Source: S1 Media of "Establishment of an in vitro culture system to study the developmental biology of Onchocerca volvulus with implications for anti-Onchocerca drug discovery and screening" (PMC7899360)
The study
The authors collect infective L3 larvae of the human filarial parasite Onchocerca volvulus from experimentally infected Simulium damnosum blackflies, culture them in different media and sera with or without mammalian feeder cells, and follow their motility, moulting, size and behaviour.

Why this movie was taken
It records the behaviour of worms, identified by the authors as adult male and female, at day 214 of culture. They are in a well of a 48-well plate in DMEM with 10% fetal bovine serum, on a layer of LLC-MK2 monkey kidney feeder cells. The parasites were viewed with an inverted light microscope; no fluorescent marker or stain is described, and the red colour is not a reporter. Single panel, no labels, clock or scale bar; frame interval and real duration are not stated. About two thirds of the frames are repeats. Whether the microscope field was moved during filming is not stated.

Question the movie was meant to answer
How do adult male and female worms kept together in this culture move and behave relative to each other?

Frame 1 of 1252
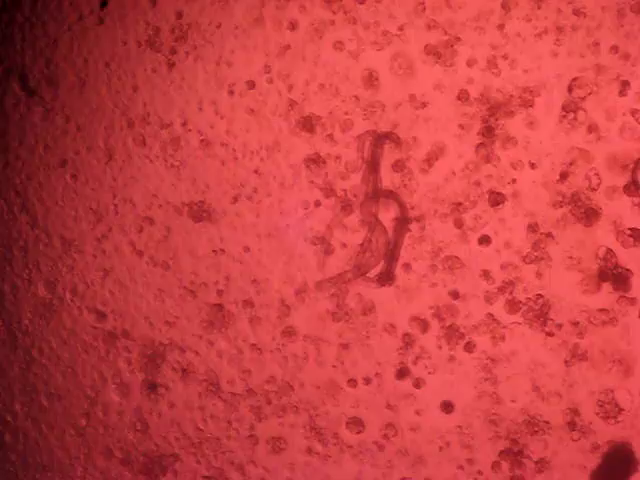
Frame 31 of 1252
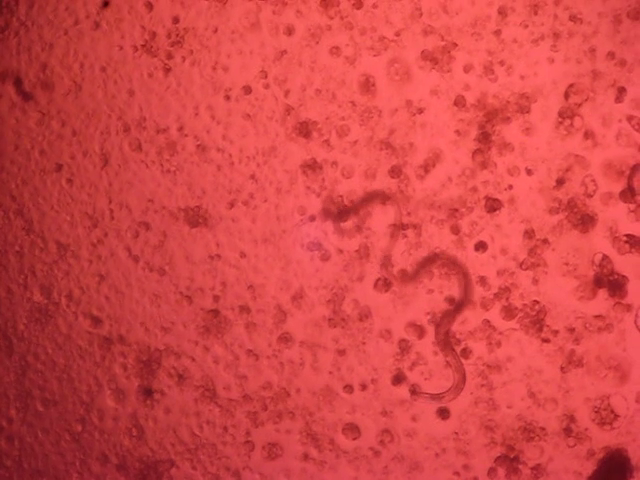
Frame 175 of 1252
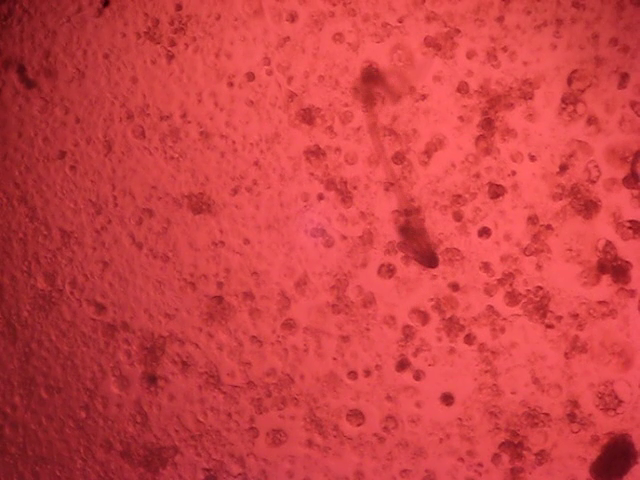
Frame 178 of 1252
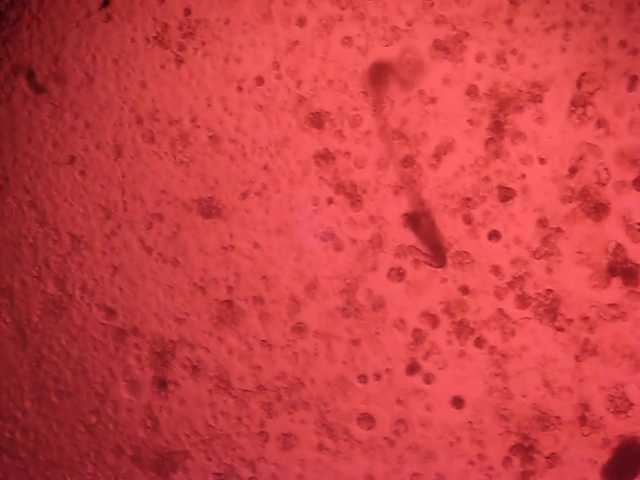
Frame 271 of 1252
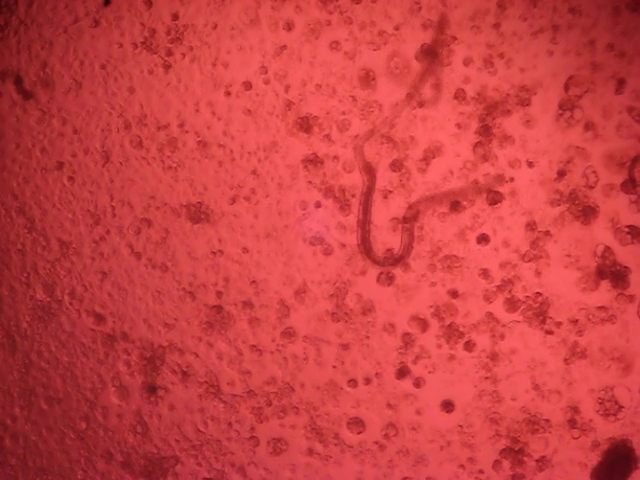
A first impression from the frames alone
The partner stays at one body site through every reach, ball-up, recoil and turn. The tangle is recognisable at one end of the assembly in the stretched views (31-108, 215-286, 537, 805-964, 1144-1216) and survives the tight knot at 715-751 and its fast release. A loosely looped worm would be expected to slide along or fall off. If the narrow end is the anterior end, the site would match the known anterior vulva of filarial females. Neither the head nor the sex of either worm can be read here, so an accidental knot at the thinnest part remains possible.

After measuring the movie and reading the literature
Male worm stays fixed near female's head
In one filmed pair of river-blindness worms, the slimmer worm stays wound around one spot about one sixth of the way from one end of the stouter worm, however the pair bends or stretches; the authors already report this as a male attached at the female's vulva region.

What could not be tested comes first: no same-sex pair, separation or long recording exists, neither head nor sex can be read in the movie, and nothing can be traced inside the tight ball at 715-751.

Two worms move as one assembly: a stout worm narrows towards one end, where a slimmer worm is wound. The first reader claimed that the wrap stays at one place on the stout worm. Because the operator moves the field, I measured along the body. A first hand tracing of 15 frames gave 278-388 px from free tip to tangle, mean 352, SD 33, with all the lowest values late, where an end is blurred. Since the tighter subset (374, SD 8) was picked afterwards, I traced 12 new frames, sorted by focus before lengths were computed. In 8 of 8 in-focus frames the distance was 368-397 px (mean 382, SD 9); in four blurred frames it was 319-379. In-focus means before and after the ball were 377 and 388 px. The site is therefore constant to a few per cent, about 0.15-0.18 of body length from the near end. The observation is confirmed for one pair.

In S2, with two males on one female, the site stays near the same end, but the later distances are 9.6% shorter; tilt or a slight slide could explain this. It may be the same female. S3 is uninformative.

The best explanation is the authors' own. They report males attached to the vulva region, cite this movie for it, and give 82 days in all. Figure 6 labels the wrapped end as the female's anterior end with the male's posterior end at the vulva region; my read-off puts it at 0.17 of her length, about 490 um from the head. Females are the longer sex at this age, males carry developed spicules, and the vulva of O. lupi is 598 um from the head. Against this, Figures 8 and 9 describe the vulva as about mid-body.

Seen: a stable site. Inferred: male, female, head and vulva. Untested: how the grip is held and whether sperm pass. A passive knot on the thinnest part remains possible, about 15-20%.

The finding is real but is the paper's reported result. Only a measurement of position in one pair is added, and searches found no other filmed filarial pairing. Interest is low.

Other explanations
1) Passive knot caught on the narrow end (about 15-20%). For: body is thinner there and the wrap has several turns; no same-sex pair was filmed, so it cannot be excluded. Against: same place through stretch and release, same place in Fig 6 two days earlier, and reported attachments lasting 82 days in all. 2) Attachment at the tail of a female (under 5%). Against: Fig 6 labels the wrapped end anterior; the movie alone cannot decide. 3) Apparent constancy from stage motion, focus or repeated frames (under 2%): body-based distance and a check argue against it; focus scatters the numbers rather than steadying them. 4) Slow sliding within the clip (about 5%): in-focus lengths change 3% across the ball-up; the 9.6% fall in S2 is for it.

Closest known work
Nearest: PMC7899360 (source, opened): same movie, same pair, same site, same interpretation; what is left as new is only a within-clip measurement of site position in one pair. PMC6353222 (opened, keyword passages): O. volvulus L5 in vitro, coiling and entanglement in feeder cells; no male-female attachment in those passages. PMC3818983 (opened, passages): O. lupi vulva 598 um from the anterior end; anatomy only. PMC4544663 (opened, passages): Brugia malayi head-to-vulva distance 0.12 of length in day-5 female L3, insemination inferred between days 50 and 60; no filmed pairing. PMC7218593 (opened, passages): O. fasciata, nothing on pairing. PMC7671495 and PMC9205518: search results only, not opened. Searches returned no other film of filarial pairing.

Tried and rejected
Image-coordinate tracking (stage is moved). Automatic width profile as an internal landmark (too noisy). The ball (715-751) and folded frames (about 304-484), where strands cannot be told apart. Frames 76, 214, 916, 1153, 1171 and 1186 of the second sheet were not traced because an end was hidden, cut off or ringed. S3 as a test (worms hidden). My earlier argument from partner replacement was dropped: the paper does not say clearly that one male replaced another. The mid-body vulva label as refutation was rejected, because Fig 6 labels the anterior wrap as the vulva region.

